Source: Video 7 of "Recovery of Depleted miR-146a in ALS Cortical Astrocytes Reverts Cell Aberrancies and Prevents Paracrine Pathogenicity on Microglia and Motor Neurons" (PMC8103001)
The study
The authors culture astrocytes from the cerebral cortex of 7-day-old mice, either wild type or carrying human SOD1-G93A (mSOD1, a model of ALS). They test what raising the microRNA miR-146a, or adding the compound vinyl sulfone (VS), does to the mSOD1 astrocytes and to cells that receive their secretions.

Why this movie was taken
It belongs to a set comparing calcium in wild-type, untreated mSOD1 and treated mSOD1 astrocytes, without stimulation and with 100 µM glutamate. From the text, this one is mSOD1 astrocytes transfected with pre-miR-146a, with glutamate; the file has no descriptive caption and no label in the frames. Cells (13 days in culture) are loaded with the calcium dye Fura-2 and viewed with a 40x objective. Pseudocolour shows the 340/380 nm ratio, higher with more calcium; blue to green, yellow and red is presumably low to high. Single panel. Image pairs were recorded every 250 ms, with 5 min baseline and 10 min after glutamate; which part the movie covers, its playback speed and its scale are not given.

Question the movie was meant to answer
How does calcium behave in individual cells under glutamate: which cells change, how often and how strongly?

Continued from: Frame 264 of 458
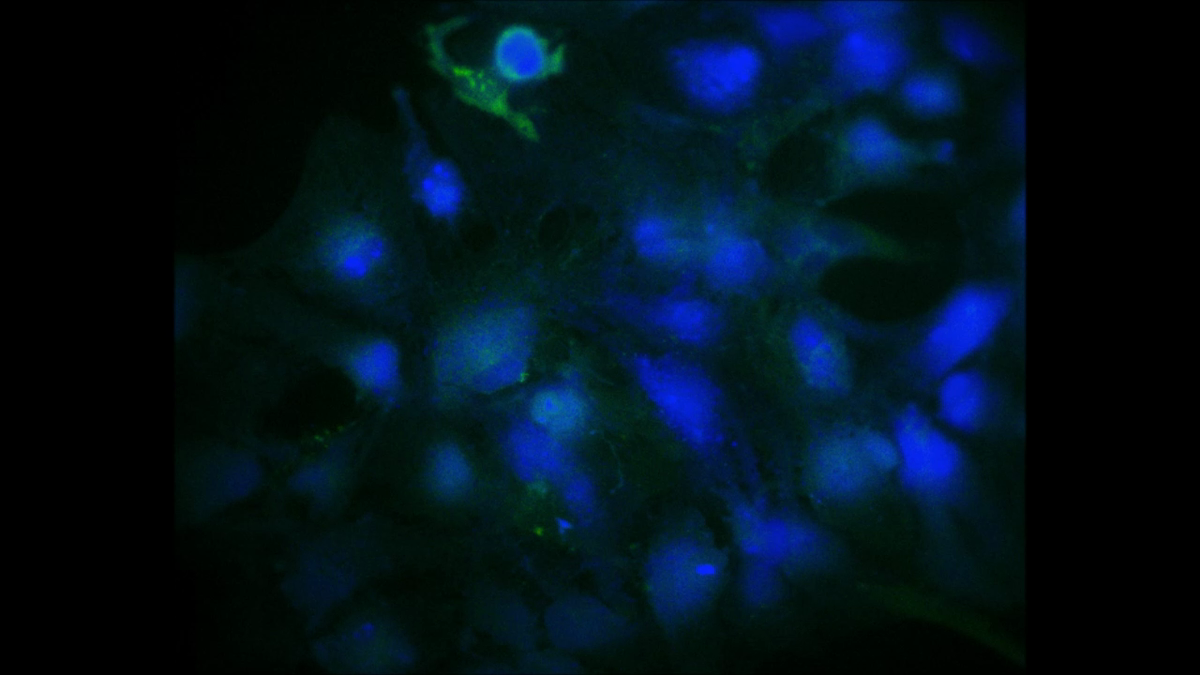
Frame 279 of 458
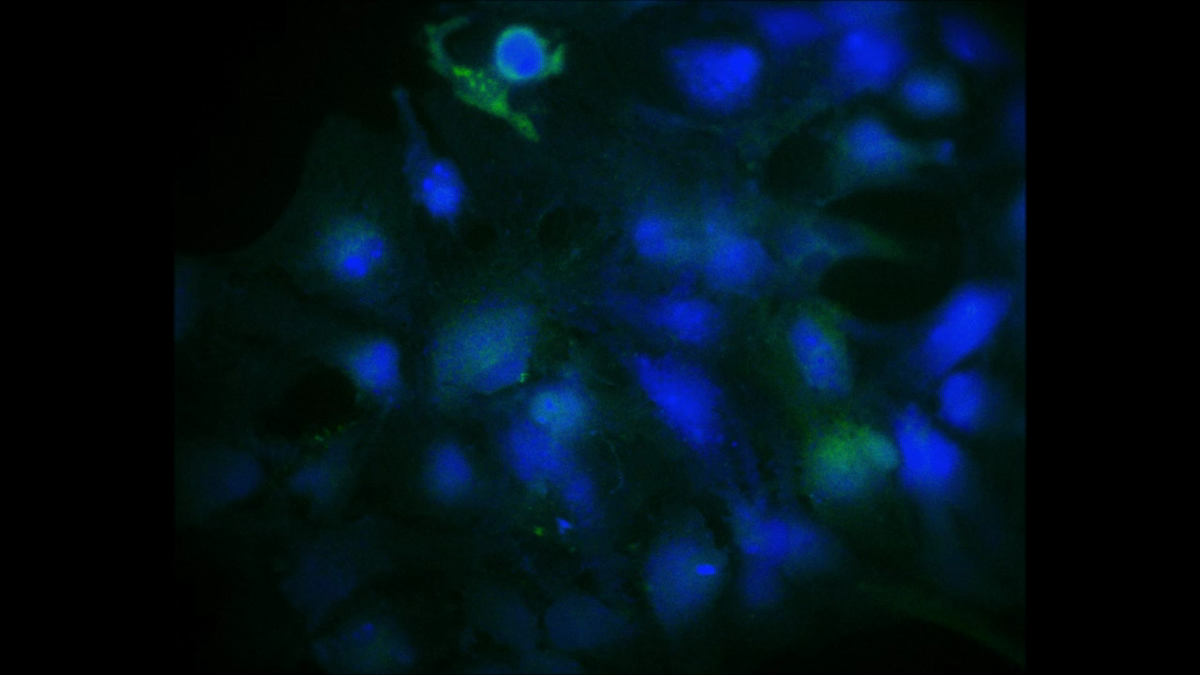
A fresh calcium transient has begun in the astrocyte that appears to be the soma just below the lower main responder, which until now had shown only a modest rise. It stays near its earlier level for most of the interval, then the Fura-2 ratio climbs across the soma, strongest on the side facing the lower responder, and through the thin cytoplasm between the two. The late, steep rise suggests regenerative IP3 receptor release rather than a gradual build-up of entry, although held images hide its true speed.

The signal also rims the lower responder's soma, while that cell's oval, probably nuclear, region stays low. Either a broad lamella of the active cell lies against it, or the lower responder is starting a second, perinuclear rise, perhaps coupled through gap junctions or ATP. The overlapping edges leave both possible, and the somata on either side remain at rest.

Elsewhere, the soma that rose near the small gap is back at rest and its lamella fades further, while the faint rise in the extension at the sheet's lower edge is largely maintained.

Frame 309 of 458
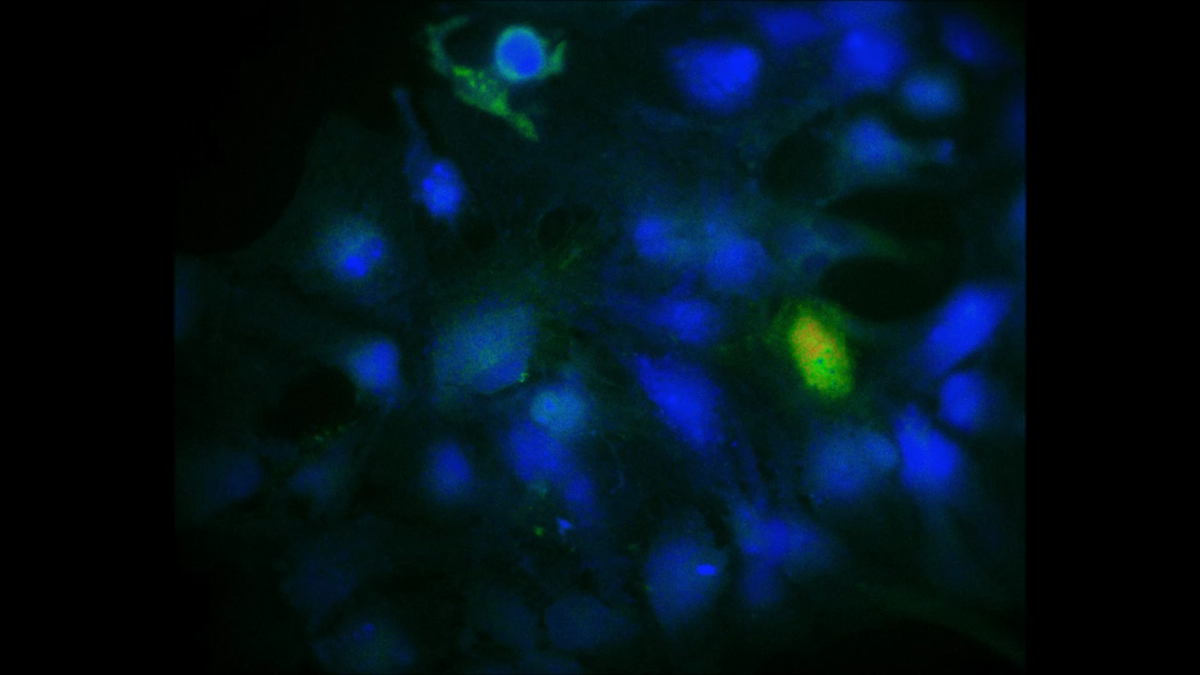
The lower responder has fired a second, strong calcium transient just as the soma below it recovers. This supports one of the two readings at frame 279: the raised rim was probably this cell's own perinuclear cytoplasm starting to rise. That pattern persists briefly, then the Fura-2 ratio jumps across the whole soma. The oval, probably nuclear, that was lowest at rest becomes its highest part, as at the first peak; regenerative IP3 receptor release flooding the cytosol, with calcium entering the nucleus through its pores, would fill it. Its higher reading may partly reflect how the dye behaves there. The first transient became visible on the opposite flank, so the two need not share one start site. The ratio then eases, so release or entry nearly balances the pumps.

The lower soma's main body falls as the responder peaks, while a small lobe on its far side rises later before fading; this may be a second, overlapping cell. The sequence fits local signalling through gap junctions or ATP, but independent oscillations remain possible, since the adjacent somata on the other sides stay low. The small astrocyte beside the large flat cell also gives a brief low rise at the time of the responder's peak. Fine processes near the sheet's centre rise faintly at the end, without an evident somatic response.

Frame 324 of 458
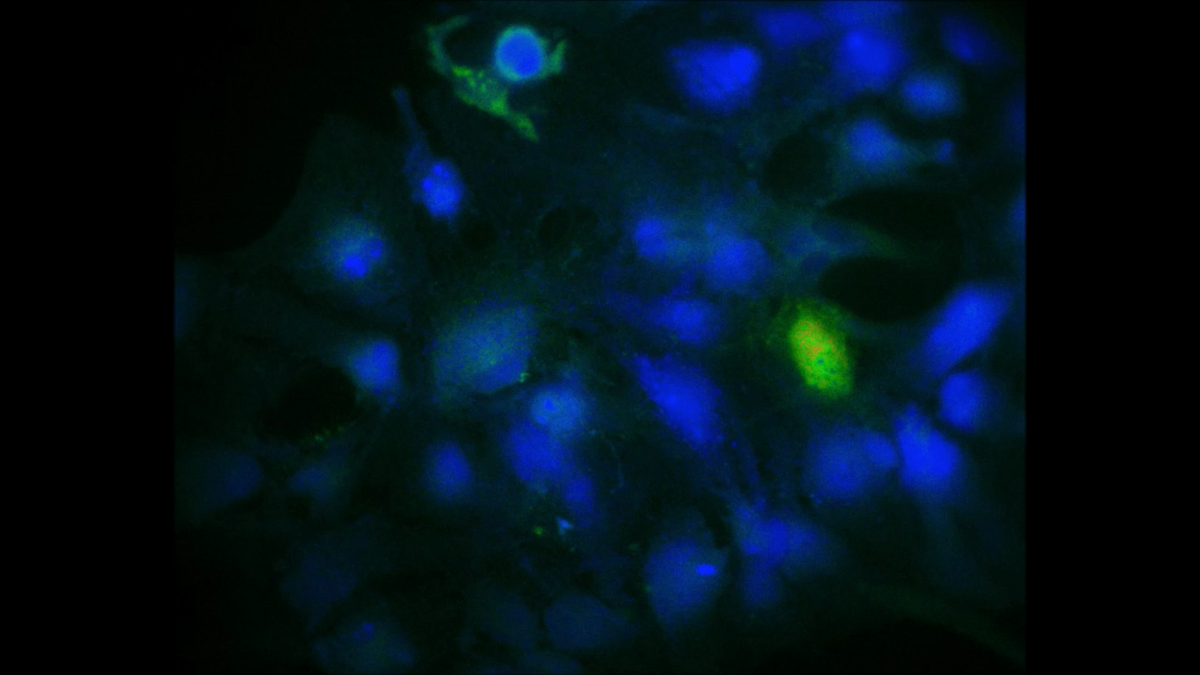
The lower responder is only beginning to clear its second transient. Its Fura-2 ratio eases across the soma, mainly over the oval that had been highest, while the surrounding thin cytoplasm of the cell hardly falls and the whole cell remains far above rest. The cell also held a plateau during its first transient, so slow recovery now looks like a repeated property of this astrocyte. Sustained IP3-driven release or store-operated entry probably keeps nearly balancing SERCA and plasma-membrane pumps.

The soma below it, including the lobe on its far side, settles to near baseline, so the responder's prolonged high calcium is not visibly re-exciting its closest neighbour. That neighbour may be refractory after its own transient, or coupling may be weak. The faint rise in the fine central processes disappears without recruiting a soma, consistent with a brief local event. The small soma beside the large flat astrocyte also declines, and no new cell clearly fires.

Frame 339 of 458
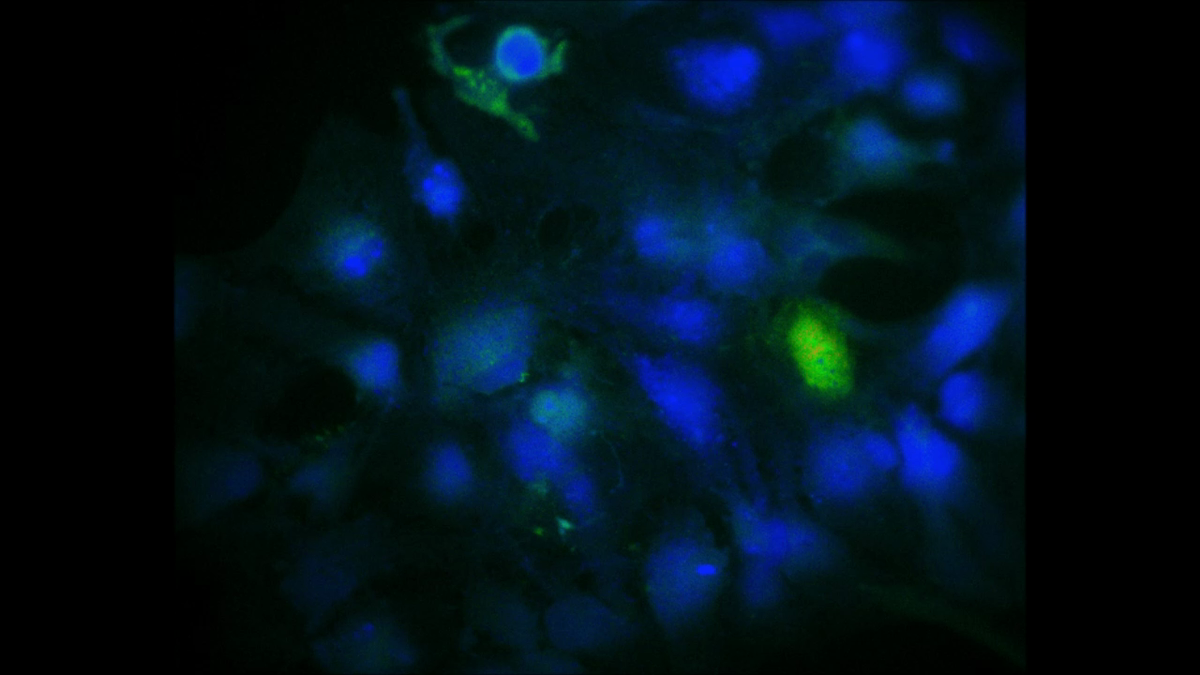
The small astrocyte beside the large flat cell is beginning a new calcium rise, while the lower responder slowly clears its second transient. The small cell's Fura-2 ratio stays flat for most of the interval. It then climbs across the soma and faintly into thin cytoplasm toward the flat cell, with only a small spot in the soma remaining low. It has made several such low rises, at 144, around 249 and at 294, so it behaves like a weak oscillator whose release never becomes large, perhaps because each event empties or recruits only part of its store.

The upper responder also begins a faint third rise, across its soma and along its margin, far weaker than its first two. Small extensions on the far side of the soma below the small astrocyte rise in the same step, although that soma stays low. They may be processes of the small astrocyte running over or under this neighbour, or separate microdomains; one of them rose around frame 219 without it.

The lower responder loses some of its highest-ratio patches only late on, so release or entry probably still nearly balances pumping.

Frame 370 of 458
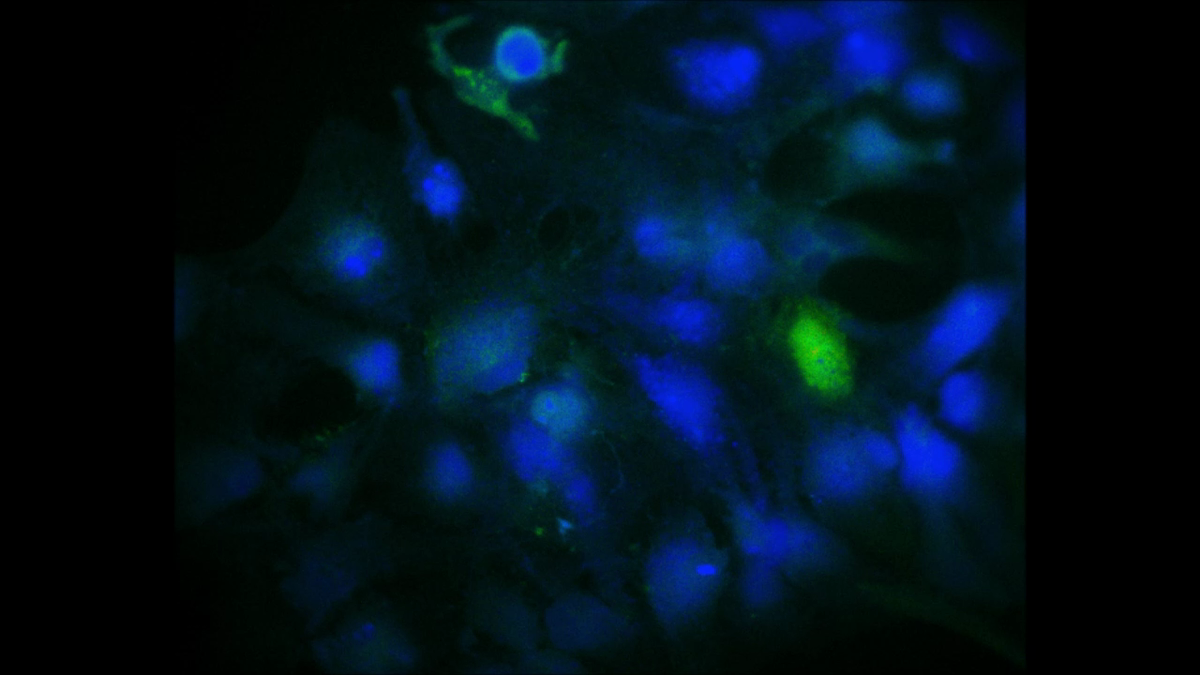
The lower responder keeps clearing its second calcium transient at the same slow pace, and no new astrocyte clearly fires. Its Fura-2 ratio loses most of the remaining high patches in small steps, but the whole soma is still far above rest. Continued IP3-driven release or store-operated entry probably still offsets much of the pumping, though slow SERCA or plasma-membrane extrusion would give the same shallow decline. The somata around it stay low, so even this prolonged elevation does not visibly recruit neighbours.

The upper responder's faint third rise builds slightly and then holds, reaching the short process but staying a small fraction of its earlier peaks; its stores may be only partly refilled, or its drive weaker. Late in the interval, the patch beyond it that lit up around frame 84 rises again, faintly, with its soma still low, so the same spot is active twice.

The small astrocyte beside the large flat cell drops back by about half, ending another low rise. The small extensions beyond the neighbouring soma fade over the same interval. They moved with it this time but not around frame 219, so whether they belong to it remains open.

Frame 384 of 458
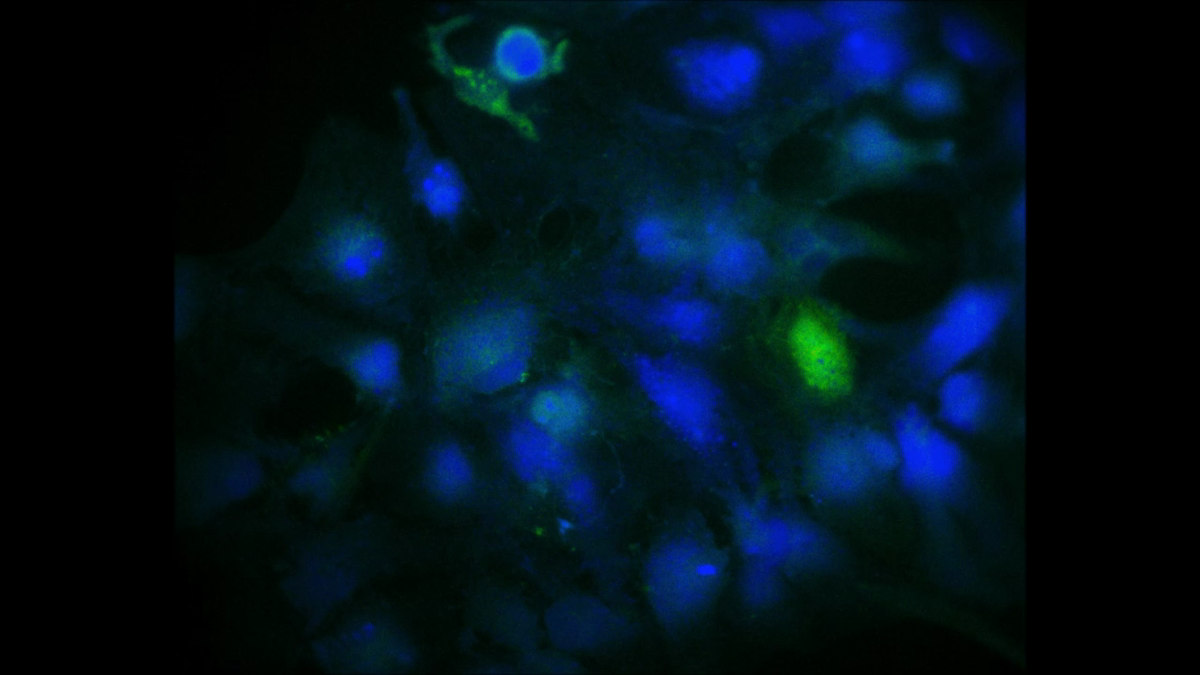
The soma below the lower responder is starting a modest new calcium rise while the responder itself remains on its long, shallow decline. The neighbour's Fura-2 ratio lifts slightly across its main body and stays far below its earlier transient. Its IP3 receptors may have recovered enough for limited release, or low-level entry may be building. Calcium or IP3 leaking from the still-active responder through gap junctions could contribute, but the other somata beside the responder stay low. The rise qualifies my conclusion that the responder's plateau does not re-excite this neighbour, though it does not show coupling.

In the responder, the few remaining highest-ratio spots fade but the soma as a whole barely falls, so release or entry still nearly matches clearance.

Near the small gap on the opposite side of the sheet, a slender process rises faintly without a clear response in the adjacent somata. This is probably local activity, with its parent cell uncertain. The small astrocyte beside the large flat cell holds its moderate elevation, so the easing I noted at frame 370 has not continued.

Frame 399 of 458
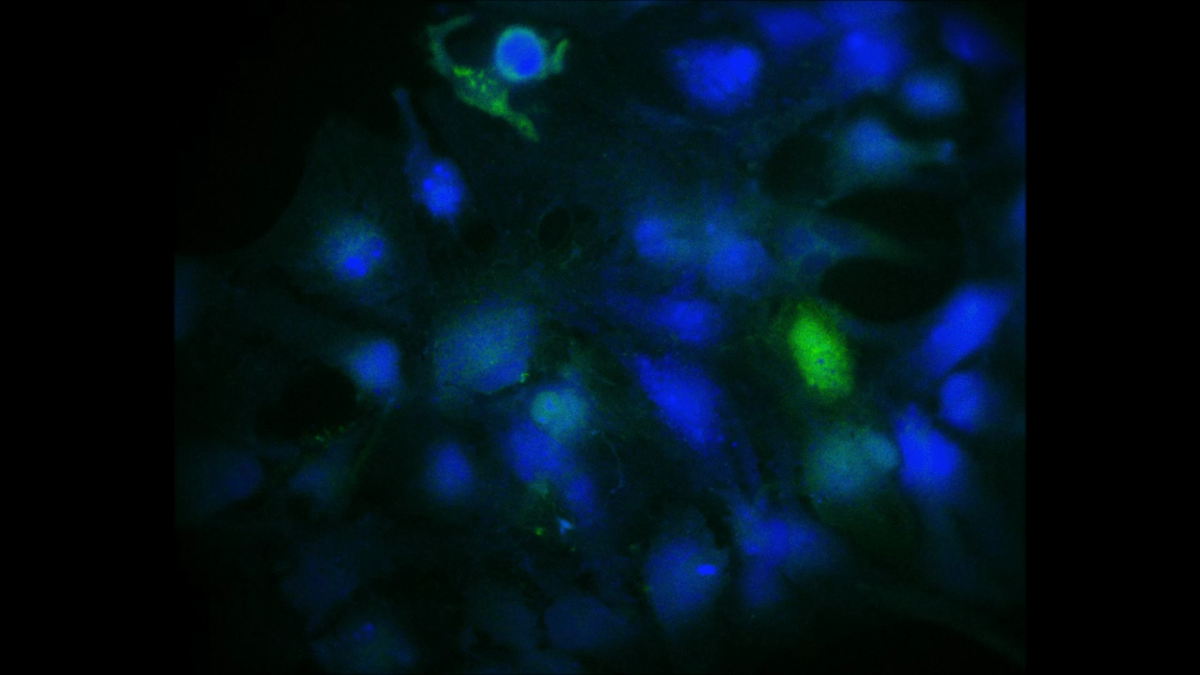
The soma below the lower responder turns its modest rise into a clearer second calcium transient. Its Fura-2 ratio stays nearly flat for most of the interval, then climbs across the main body and the lobe on its far side, with a fainter lift in the surrounding thin cytoplasm. The late step suggests that slow entry or leak brought its IP3 receptors to the point of regenerative release, though the level is still well below the responder's. The lobe now rises with the main body, whereas it lagged at frame 309. That favours one cell, or two well-coupled ones, over an independent overlapping neighbour.

The responder barely declines, so this neighbour fires during its plateau. Before, the neighbour rose first. Changing order fits separate oscillators at least as well as a fixed relay, and the other adjacent somata stay low.

The small astrocyte beside the large flat cell makes another of its low rises, and the extensions beyond the neighbouring soma lift faintly in the same step, which is compatible with a connection but does not show one.

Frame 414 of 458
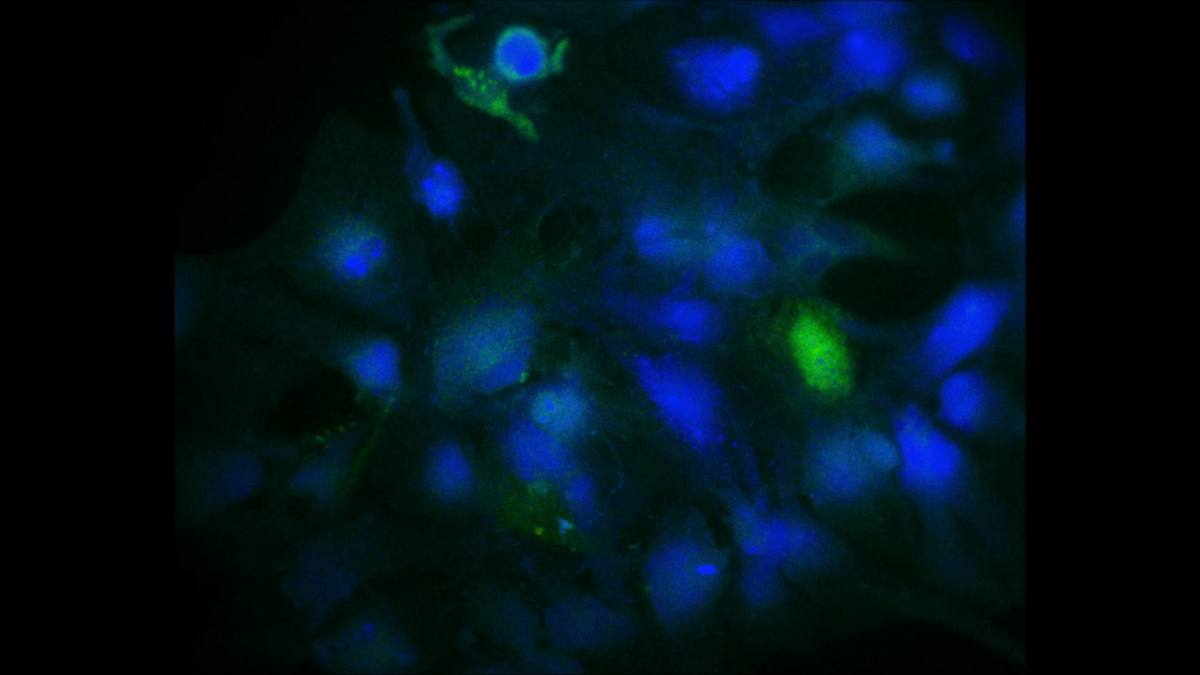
The soma below the lower responder is already ending its second calcium transient, while the responder itself barely declines. The neighbour's Fura-2 ratio falls across the main body, the far-side lobe and the surrounding thin cytoplasm to just above rest. The lobe again follows the main body, as one cell or a tightly coupled pair would. These two adjacent astrocytes see much the same bath, so their different durations probably reflect differences in receptor drive, store-operated entry or pumping within each cell.

On the other side of the sheet, a broad patch of thin cytoplasm beyond the small astrocyte's neighbour now rises, around spots that were already high, while the small astrocyte eases. This is the territory that rose at frame 249 with the soma near the small gap, so it is probably that cell's lamella signalling again, this time with the soma still at rest; local IP3 receptor release or entry could confine it there. The slender process by the small gap strengthens too, without a clear somatic response, and the fine central processes may lift faintly.

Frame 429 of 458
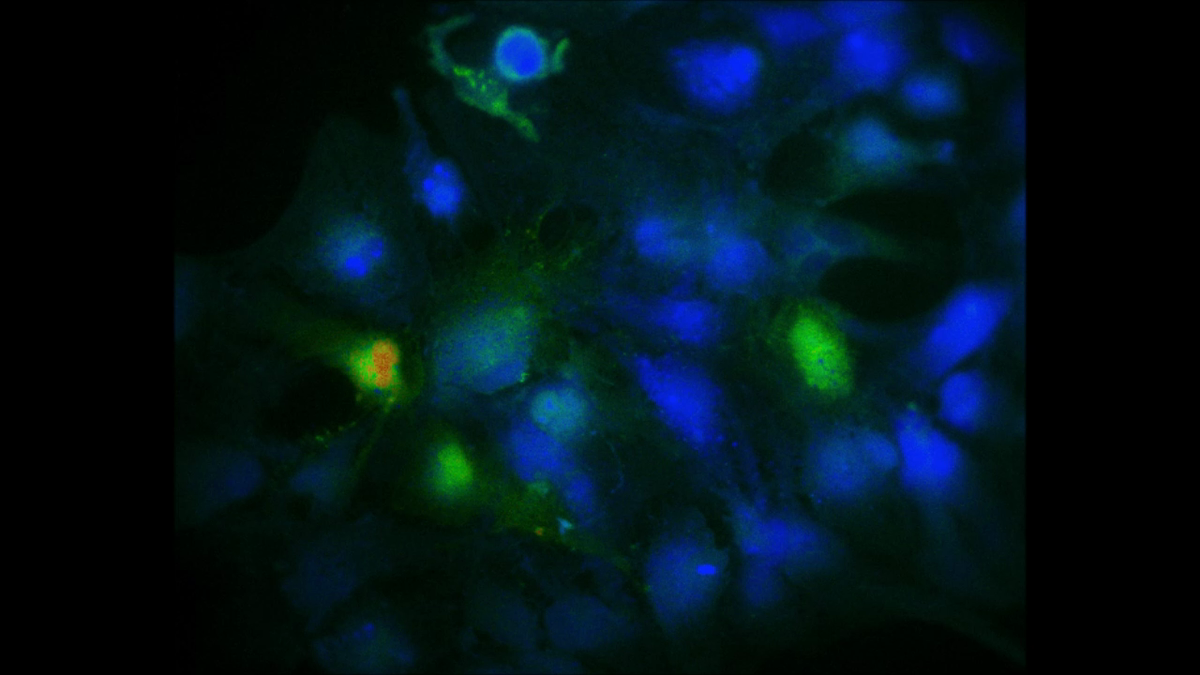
Two astrocytes near the small gap have just released calcium, and a neighbouring territory rises with them. Both somata stay at rest until the last step. The Fura-2 ratio then jumps in the soma bordering the gap, silent until now, to well above the lower responder's plateau, and spreads into its lamella. The second soma rises less, with a continuous veil of raised cytoplasm reaching the patch that brightened at frame 414. This is the cell that rose modestly at frame 249, now firing a second and stronger transient, and its lamella led its soma. The slender process by the gap, raised since frame 384, likewise leads to the strongly firing soma and may have been early peripheral activity preceding regenerative IP3 receptor release.

The large flat cell lifts slightly, more clearly in the thin cytoplasm beyond it. This clustering is the best hint yet of gap-junction or ATP signalling, but held images hide the order. The small astrocyte makes only another of its low rises, and the responder holds its plateau, arguing against a sheet-wide response.

